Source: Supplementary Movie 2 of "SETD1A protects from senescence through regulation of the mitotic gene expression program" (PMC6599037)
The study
SETD1A is an enzyme that methylates histone H3 on lysine 4 at the promoters of active genes. The authors reduce its level with short hairpin RNAs in cultured human cancer cell lines and test what this does to cell proliferation, cell division and cell fate.

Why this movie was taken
It is the knockdown half of a pair of live recordings; the other movie shows control cells given an shGFP construct. A549 human lung cancer cells expressing RFP-tagged histone H2B (red, marks chromatin) were infected with lentivirus carrying shSETD1A. Imaging began about 24 h after infection. The red signal is overlaid on a grey image of the cells, in a single panel. The methods give confocal imaging at 20x, one image every 5–8 min, from 24 to 96 h after infection; the exact interval and span of this cropped clip are not certain. The description says time is shown in hr:min, but no clock is legible in the frames checked. No scale is given.

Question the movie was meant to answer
How do individual cells and their chromatin behave over time after SETD1A knockdown, including whether they divide, how any divisions proceed, and what the cells look like afterwards?

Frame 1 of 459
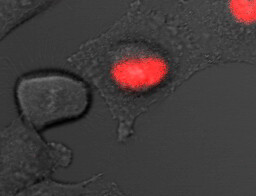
These A549 lung carcinoma cells normally cycle repeatedly: they copy their DNA while spread flat, then condense their chromosomes, round up, segregate them on a spindle and split by cytokinesis. H2B-RFP is built into nucleosomes, so it follows chromatin through each of these steps. SETD1A, working in a COMPASS-type complex, methylates H3K4 at active promoters and supports transcription, including, probably, of genes needed for division. The shRNA destroys its mRNA, but existing protein and the products of its target genes must also run down, so effects may lag infection and emerge over one or more cycles. Knockdown in any individual cell cannot be read from these signals.

About a day after infection, the central cell is in interphase. Its chromatin fills a single smooth oval nucleus with no resolved chromosomes, and its body is flat and adherent, with a thin margin and a narrow process that may be a trailing tail or a protrusion. A labelled neighbour also has a compact, smooth-edged nucleus, only partly in view. The thick, steep-edged cell alongside is probably in metaphase: it has drawn in its margins, shows no nucleus, and carries a narrow bar across its middle that looks like a chromosome plate. It lacks detectable H2B-RFP, so this rests on the unlabelled image alone. Nothing yet distinguishes the labelled cells from ordinary cycling cells.

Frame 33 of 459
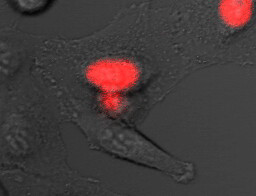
The unlabelled thick cell divided at the start of this interval. A deep furrow cut it in two by frame 3, and two rounded, steep-edged daughters stood apart one interval later. They respread within a few frames, at first joined by a narrow, midbody-like junction that later parted, and each then showed an interphase-type nucleus with nucleolus-like bodies. The bar I took for a metaphase plate therefore was one. Without H2B-RFP, segregation quality is unknown, as is whether the cell was infected or knocked down. One daughter is now spindle-shaped, tipped by a ruffled protrusion.

The central cell stayed in interphase, withdrawing its narrow process and shifting its smooth, uncondensed nucleus slightly. A dim, blurred H2B-RFP body appeared beside that nucleus over about frames 8–12 and then stayed there. It arose without rounding or chromosome condensation, so it is not a missegregated chromosome from a division here. Its surrounding shadow suggests a chromatin-containing fragment of a dead cell that settled on top, though a nuclear bleb remains possible.

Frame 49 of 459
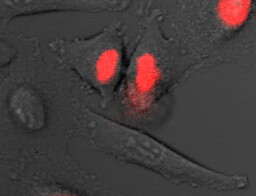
The central cell entered mitosis and divided in two, so any SETD1A loss had not prevented division by this point. Its H2B-RFP chromatin first became notched, then ragged and irregular as the body retracted, as expected in prometaphase. Thin retraction fibres kept it tethered to the substrate. The rounded cell then aligned its chromosomes into a plate and separated them into two similar masses, with no lagging chromosome or bridge resolved. From an apparently intact nucleus to anaphase took about eight frames, roughly 40–65 minutes at the stated interval, with no sign of prolonged arrest. The daughters are now respreading, each with one compact nucleus; one is slightly irregular, perhaps because it is still reforming. Residual SETD1A or its target proteins could have supported this division.

The dim H2B-RFP body remained outside the rounded cell, ruling against my nuclear bleb alternative and favouring adherent cell debris. The labelled neighbour stayed in interphase, while the unlabelled spindle-shaped cell elongated.

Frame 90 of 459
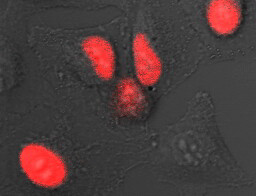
The daughter nuclei have returned to interphase organisation over about 41 frames, roughly 3.5–5.5 hours at the stated interval. Their dense, lobed H2B-RFP masses enlarged and became smoother and more finely textured, as expected when chromatin decondenses and nuclei import protein. They remain elongated or indented, probably shaped by cytoskeletal forces.

The surrounding cytoplasm spread quickly behind a ruffled margin, then flattened. The deep, dark cleft between the nuclei thinned first to a row of granules and then to a fine line that still runs between them. That is what two sister cells look like as they flatten against each other, so cytokinesis probably held, although a thin midbody bridge could not be seen here.

The H2B-RFP body beside them gained a bright focus that separated from the nearer nucleus, then blurred again. Debris shifting through focus fits best, although a shed nuclear fragment is not excluded. The unlabelled spindle-shaped cell broadened as it repolarised, and a second labelled interphase cell moved in. No new mitosis is visible.

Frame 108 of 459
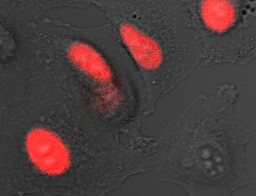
The daughters are now moving apart as two separate cells. Their nuclei at first kept close company, then from about frame 102 a smooth strip edged by dark margins widened between them. Whether that strip is bare substrate or thin overlapping lamella is unclear. Each nucleus turned and reshaped as its cell moved: one straightened from a bean into an oval, while its sister stayed pear-shaped, probably under cytoskeletal tension. Both retain evenly textured interphase H2B-RFP.

The dim H2B-RFP body touched the sister's nucleus briefly, then travelled with the other daughter as the two parted. It became fainter and more diffuse, fitting debris held on or in that cell and drifting out of focus or breaking down.

The unlabelled cell broadened, shifting its ruffles and its nucleus with prominent nucleoli. Over 18 frames, roughly 1.5–2.4 hours, no cell entered mitosis, too short a time to indicate cell-cycle arrest.

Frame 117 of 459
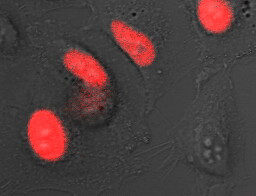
The labelled cells remain in interphase, and over these nine frames (roughly 45–70 minutes) the activity is in movement and cytoskeletal remodelling. The sisters' nuclei stay about as far apart as before, so their separation has paused. The labelled neighbour's nucleus turned steadily as it moved toward one daughter. Its two bright internal bodies, probably nucleoli, turned with it, so the whole nucleus rotated rather than only changing outline. In other migrating cells, microtubule motors and actin forces drive such rotation.

The dim H2B-RFP body swung around the pole of the same daughter's nucleus and stayed diffuse inside its dark halo. This keeps debris on or inside that cell the best explanation, without showing whether it is being digested.

The unlabelled cell renewed its ruffles, then narrowed as its flank pulled in, consistent with actin-driven protrusion and rear contraction. Thin straight fibres between it and the spread cells may be retraction fibres or actin bundles. None of this distinguishes SETD1A loss from ordinary interphase motility.

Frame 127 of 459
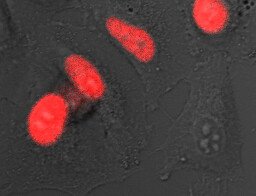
The labelled cells are still in interphase, and the clearest change is continued nuclear movement. The neighbour's nucleus kept rotating and closed in on one daughter's nucleus. Its two probable nucleoli turned with its long axis, which supports rotation of the whole nucleus rather than a change of outline alone. Its smooth edge and uncondensed H2B-RFP give no hint of approaching prophase. The sister's nucleus stayed pear-shaped and only slightly farther away.

The dim H2B-RFP body slid from the daughter's nuclear pole into the narrowing gap between the two nuclei, and its visible area and dark halo shrank. The closing nuclei may be squeezing or hiding it, or it may be breaking down. Its position between them makes my assignment of this debris to the daughter less secure.

The unlabelled cell respread at its base as the straight fibres disappeared, leaving a thin, bulb-tipped process that may be a retracting tail or a small protrusion. No labelled cell divided over these ten frames, still too short an interval to indicate arrest.

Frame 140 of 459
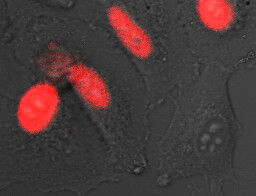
The labelled cells stay in interphase. Over these 13 frames (roughly 65–105 minutes), the neighbour's nucleus stopped closing in on the daughter's and drew away again, with little further rotation of its two probable nucleoli. A straight border sharpened beneath the daughter's nucleus and ran toward the free margin, ending near a granular tip. It is probably an overlapping cell edge or contact, with the daughter's rear narrowing as the two cells shift.

The dim H2B-RFP body slid out of the gap and around the daughter's nuclear pole, then spread into a broader, fainter patch. Its earlier shrinkage was therefore probably squeezing or concealment rather than breakdown. It stayed with the daughter as the neighbour left, strengthening my original assignment; defocus or loosening chromatin could explain its diffuse look.

The sister's nucleus slimmed from a pear toward a long oval, probably as cytoskeletal forces changed. The unlabelled cell's flank became concave, while its thin process shortened to a rounded knob. No labelled cell divided.

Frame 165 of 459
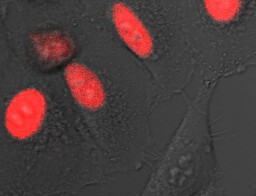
The labelled cells remain in interphase, roughly 10–15 hours after the division at the stated interval. A549 cells commonly take about a day per cycle, so the absence of a second mitosis is not yet evidence of arrest. The daughter's nucleus has become a shorter, more regular oval and the sister's has also smoothed, probably as tension on them eased. The neighbour's nucleus tilted, then swung back as it moved away, so it rocked rather than rotating steadily. The border between the neighbour and the daughter sharpened, then faded as that nucleus withdrew, fitting a changing cell overlap.

The dim H2B-RFP body drew off the daughter's nuclear pole and became more compact inside a thicker dark halo, arguing against steady loosening of its chromatin. It looks like a rounded dead-cell remnant perched above the focal plane.

The unlabelled cell moved its nucleus and cell body away from its neighbours, narrowing behind into a tapering tail still anchored at the contact. Fine retraction fibres along its flank indicate that its edge withdrew while some adhesions held.

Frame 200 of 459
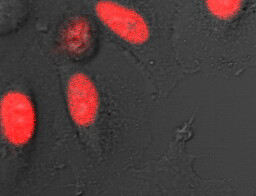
The labelled cells are still in interphase, roughly 13–20 hours after the division at the stated interval, so absence of a second mitosis remains compatible with an ordinary A549 cycle. The neighbour's nucleus rocked, swung over and then stood upright while a steep dark cell edge developed beside it. That cell has probably pulled in its flank and thickened, but its nucleus shows no chromosome condensation to suggest prophase. The daughter's nucleus turned nearly upright, while the sister's tipped over, both smooth-edged.

The dim H2B-RFP body left the daughter's nuclear pole and settled beside the sister's nucleus, still rounded and haloed. This weakens my assignment of it to the daughter and favours debris carried on the cell surfaces, although it could lie on either cell's lamella.

The unlabelled cell broke its anchored contact early, leaving retraction fibres that then vanished. Its body moved largely out of view, with thin processes repeatedly extending and withdrawing behind it; the latest ends in a ragged tip.

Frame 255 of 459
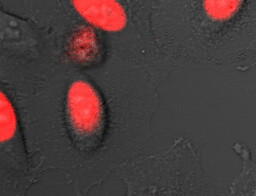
The daughter has thickened around its nucleus without entering mitosis. Granular cytoplasm that had trailed loosely beside and behind the nucleus gathered late in the interval into a steep-edged oval mound, while a thin cell margin still appears spread farther out. Organelles and cytoskeleton are probably drawing toward the cell centre, perhaps through actomyosin contraction. Its H2B-RFP is somewhat brighter, with a blurred lower nuclear pole, which could mean that the nucleus has lifted or tilted. Early mitotic rounding is possible, but no condensed chromosomes are resolved.

The neighbour kept its steep flank and uncondensed chromatin before moving partly out of view, so its thickening has not led to visible division. About 17–28 hours after the recorded division, neither sister has divided again; this is beginning to approach or exceed a usual A549 cycle but does not establish arrest.

The dim H2B-RFP body stayed rounded and moved against the sister's nucleus, still consistent with carried debris. The unlabelled cell replaced its ragged process with a broad, ruffled lamella.

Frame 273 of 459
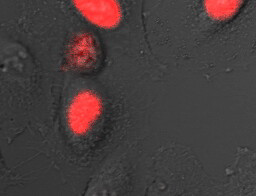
The daughter appears to be entering mitosis. Its H2B-RFP nucleus stayed a smooth oval that slowly swung over and came into sharper focus; then, within the last three frames (about 15–25 minutes), the chromatin shrank, lost its brighter internal patches and became notched along one side. The dark rim hugging the nucleus also gave way to a paler zone inside granular cytoplasm. This resembles the notched stage before its mother's division, so the nuclear envelope is probably breaking down as chromosomes condense. No individual chromosomes or plate are resolved, and contraction or nuclear collapse in a stressed cell remains possible.

The thickening I noted earlier was probably preparation for mitosis. If so, this cell re-entered division about 19–30 hours after its birth, arguing against arrest in this cell, though its knockdown is unknown.

The sister remains in interphase, and the neighbour left view undivided. The dim H2B-RFP body stayed rounded between the sisters' nuclei, while unlabelled cells crept in with nucleoli visible.

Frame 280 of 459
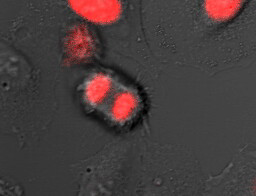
The daughter completed mitosis as far as anaphase, ruling out the stress or nuclear-collapse alternative I raised last time. It rounded up within one frame interval, fitting rapid adhesion loss and cortical tightening, while retraction fibres kept it tethered. Its H2B-RFP chromatin was first a lopsided mass, partly blurred probably because chromosomes lay at different heights. By frame 277 the spindle had gathered them into a broad plate, which narrowed by frame 279. One interval later two similar masses had separated at right angles to the plate, with no lagging chromosome or bridge resolved. The checkpoint was evidently satisfied without delay: notched chromatin to anaphase took seven frames, about 35–55 minutes, much like the mother's division. The cell is elongating with at most a shallow waist, so cytokinesis is not yet shown.

This second division comes about 19–31 hours after the first, so this lineage was still cycling, though its SETD1A level is unknown. The sister stays in interphase, and the dim H2B-RFP body remained outside the spindle.

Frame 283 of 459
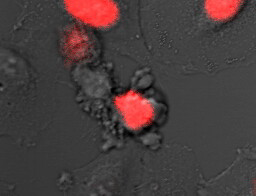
The daughter is failing to stabilise cytokinesis: its separated chromatin is being thrown back and forth through a furrow that has not sealed. By frame 281 the furrow had cut in deeply, leaving two blebbing lobes with one H2B-RFP mass each. One interval later most of the chromatin filled the lobe nearer the debris, joined by a thin neck to a small ball in the other, otherwise emptied lobe. By frame 283 it had reversed, with one irregular mass in the far lobe and none visible in the first.

Such reversals within 5–8 minutes suggest bulk flow driven by unequal cortical contraction rather than spindle movement. In other cells, this happens when anillin loss or uneven polar actomyosin unsettles the furrow. Reduced expression of cytokinesis genes after SETD1A loss could probably do the same, but that is a guess here. Apoptotic blebbing remains possible. Both chromosome sets may end up in one cell, though they have not yet settled. The sister stays in interphase.

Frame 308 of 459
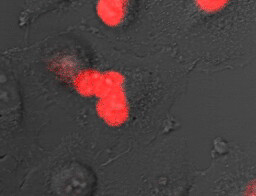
The two sisters, born together, have now both divided, with different results. The daughter has probably failed cytokinesis, leaving one cell with a large, lobed nucleus, or several touching nuclei, and roughly both chromosome sets. After frame 283 some chromatin flowed back, so by frame 287 the blebbing had calmed and a dark cleft separated a small H2B-RFP mass from one more than twice its size. A thin chromatin thread spanned the cleft until about frame 304. The masses met within the next two frames, and by frame 308 they lay in continuous, flat cytoplasm with no cleft. The furrow has evidently regressed. In other cells, chromatin caught in the cleft delays abscission (PMC3411112). No bridge was resolved at anaphase, so the unstable furrow probably pinched chromatin as it moved. Respreading and decondensation rule against apoptosis.

The sister, partly out of view, rounded at frame 287, gathered its chromatin into a bar by frames 289–291, and at frame 292 a waist formed beside a single compact mass. It blebbed and respread by about frame 298 around one smaller nucleus. It therefore probably reached anaphase, some 20–33 hours after its birth, with its other half outside the field. A link between the failure and SETD1A loss is plausible but unproven. The debris dimmed and blurred.

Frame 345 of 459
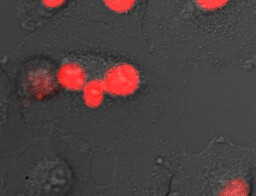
The daughter has become a single spread cell carrying its chromatin in three unequal bodies, which favours several nuclei over the one lobed nucleus I left open. Its joined H2B-RFP mass first drew together, one lobe still jutting out, then stretched into a row by about frame 327. Over the next 18 frames (roughly 1.5–2.4 hours) it resolved into a large oval and two smaller rounded bodies, still touching or narrowly joined. Shared granular cytoplasm arches around them with no cleft, supporting failed cytokinesis.

Nuclear envelopes probably reformed around chromatin groups scattered by the unstable furrow, and cytoskeletal forces are now spreading them apart. The smooth, uncondensed bodies show no mitotic or apoptotic change, although thin chromatin links could remain. In A549 cells, failed cytokinesis can activate p53 and stop the cycle through the PIDDosome, which responds to extra centrosomes (PMC5287111); this movie cannot yet show that.

A second labelled nucleus came into view beside the sister's, with a dark cell border between the two, so they are probably her two daughters, properly separated.

The debris stayed beside the nearest nucleus, briefly showing a sharp rim before blurring again.

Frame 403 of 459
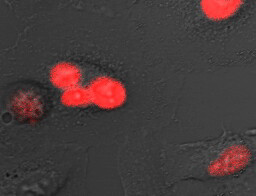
The daughter has stayed in interphase with its chromatin in three unequal bodies, so the abnormal nuclear arrangement left by failed cytokinesis has persisted rather than been repaired. Early on, the smallest body swung from upright to nearly horizontal between the other two. The cluster later tightened, probably under cytoskeletal or centrosome-linked forces that draw nuclei together in other multinucleate cells. The points of contact remain too close to tell touching envelopes from thin chromatin links. Dark, round vesicles gathered beside the smallest body around frames 360–384, then largely disappeared; they could be macropinosomes or vacuoles that fused or shrank. About 10–16 hours after anaphase, no renewed mitosis is still uninformative about arrest.

A dimly labelled cell at the edge of view divided. Its chromatin condensed at frame 348, it rounded up with retraction fibres at frames 349–350, and it held a metaphase plate until frame 352. At frame 353 one compact chromatin mass had moved toward the visible pole. That pole blebbed as a border formed behind it, and by frame 364 this daughter had respread around one indented nucleus. Its other half lay out of view, so the evenness of the split is unknown.

The debris drifted away from the daughter's nuclei and returned, confirming that it is separate from them.

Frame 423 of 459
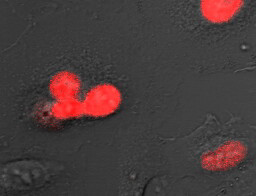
The multinucleate daughter remains in interphase, about 12–19 hours after anaphase, and is still moving its nuclei. The three H2B-RFP bodies stayed smooth, uncondensed and unequal. The smallest shifted outward between the other two while the large oval tilted upward, opening the cluster into a V. Their contacts held through this movement, so the bodies are probably tethered by chromatin or envelope, or pulled together by microtubule motors acting toward shared centrosomes. The nuclei cannot be told from one strongly lobed nucleus where they join. The cell stays spread in granular cytoplasm, with no blebbing or fragmentation to suggest death.

The debris moved steadily against the smallest body over the first half of the interval, then lost much of its dark halo while a small dark vesicle appeared within it. It may be flattening onto the cell or being engulfed, though a focus change could look similar.

The dimly labelled cell repeatedly raised and lowered ruffles, probably actin-driven, around its single indented nucleus; it did not divide.

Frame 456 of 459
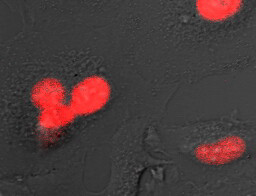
The multinucleate daughter is still alive, spread and in interphase about 15–23 hours after anaphase, so the movie nears its end with failed cytokinesis unrepaired. Its three H2B-RFP bodies keep their smooth edges and contacts while the cluster drifts and the V closes a little. They move together, which supports a tether or shared centrosome-linked pulling. The largest body's outline has grown by nearly a fifth since frame 423. Nuclear growth during interphase, with or without DNA replication, could explain this, as could flattening of the cell; near-saturated signal prevents reading DNA content. Since an A549 cycle takes about a day, the missing mitosis still cannot show arrest.

The debris passed beneath the smallest body to its far side by frame 445, swung away, then returned to overlap it. A dark vesicle remained in the cytoplasm as the debris left, so the vesicle I placed within it was probably only overlapping; such mobility also weakens my engulfment suggestion.

The dimly labelled cell's ruffles subsided late, leaving it flatter around one indented, undivided nucleus, probably as protrusion paused.

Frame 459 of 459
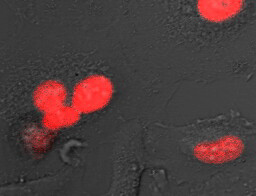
The multinucleate daughter ends the movie alive, spread and in interphase, about 15–24 hours after anaphase. Its three H2B-RFP bodies stay smooth and in contact as they drift together. That is still too early to call arrest. The better candidate for arrest is the labelled cell at the edge of view since the first frame: it has not rounded or divided in the whole clip (38–61 hours), and its nucleus is now about a third wider than when last seen whole.

The debris moved out from the smallest body mainly within one interval, by frame 458, and now shows as a grainy mass with weak H2B-RFP at that nucleus's edge. Its independent movement fits a dead-cell remnant better than a micronucleus tied to the cluster. The dimly labelled cell raised ruffles along its margin again, so the late subsiding I noted was only a brief pause.

Overall, the central cell divided once without visible error. Of its two daughters, one then segregated its chromosomes but failed cytokinesis, while the other probably divided normally. Delayed SETD1A depletion could explain a failure in the second round only, but sisters of unknown knockdown with opposite outcomes cannot show it.

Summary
A549 cells normally alternate spread interphase growth with rounding, chromosome segregation and cytokinesis. SETD1A probably supports this through H3K4 methylation at promoters of division genes, but depletion takes time and is not visible here. At 5–8 minutes per frame, the clip spans roughly 38–61 hours.

The central cell divided by frame 49 (about 4–6.5 hours), with no segregation error resolved. Its daughters respread and moved apart. One condensed its chromatin at frame 273, aligned a plate by frames 277–279 and reached anaphase at frame 280, 19–31 hours after the first division. Its furrow then became unstable: chromatin surged between blebbing lobes in frames 281–284, and a thin chromatin thread spanned the cleft until about frame 304. The furrow had regressed by frame 308. By frame 345 the single respread cell carried three unequal chromatin bodies, which persisted in interphase to the end, 15–24 hours after anaphase. The sister entered mitosis at frame 287, only 14 frames later, and probably split normally at the edge of view. A dimly labelled cell also divided there (frames 348–354). Another labelled cell never divided.

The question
The movie answers this partly. Labelled cells exposed to shSETD1A still divided: the central cell, probably both its daughters' nuclei, and a dimly labelled cell all reached anaphase, without prolonged mitotic delay. The sisters' 234- and about 246-frame cycles fall within the 220–306 frames between divisions in the shGFP movie, if both share an interval. One of these divisions failed at cytokinesis (frames 281–308), leaving one living cell with several nuclei, or one deeply lobed nucleus. Each of 12 labelled divisions followed in the shGFP movie separated into two cells, so the failure is not typical of control cells, but one failure cannot show that SETD1A loss caused it. Knockdown in each cell is unknown, and the sister's outcome argues against an all-or-none effect. Arrest of the multinucleate cell cannot be judged without longer imaging.

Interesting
First, chromatin moved back and forth through the furrow within single intervals. After anillin depletion, furrows that cannot hold anillin at the membrane oscillate and then fail, leaving one cell with two nuclei (PMC5230765). SETD1A also protects stalled replication forks (PMC6039718), so under-replicated DNA could instead have left a fine bridge too thin to see at anaphase. I am fairly confident of the movement, but not of its cause. Imaging myosin II, anillin and fine DNA bridges every few seconds, with SETD1A rescue, would separate these.

Second, the three chromatin bodies stayed in contact for over ten hours while the largest grew by about 40% in outline (frames 341–459). Chromatin links, a continuous envelope or shared centrosome pulling could hold them. I am confident of the contact and unsure of the tether. Lamin and centrosome labelling in three dimensions, with brief nocodazole treatment, would test it.

Third, a labelled cell at the edge of view stayed in interphase for all 459 frames, longer than any interval between divisions in the shGFP movie, while its nucleus widened by about a third. This is the clip's best hint of arrest or senescence, though it is one cell, mostly seen in part, and some cells may pause without knockdown. Staining the same cell for p21, EdU and senescence-associated β-galactosidase, beside shGFP cells, would test it.

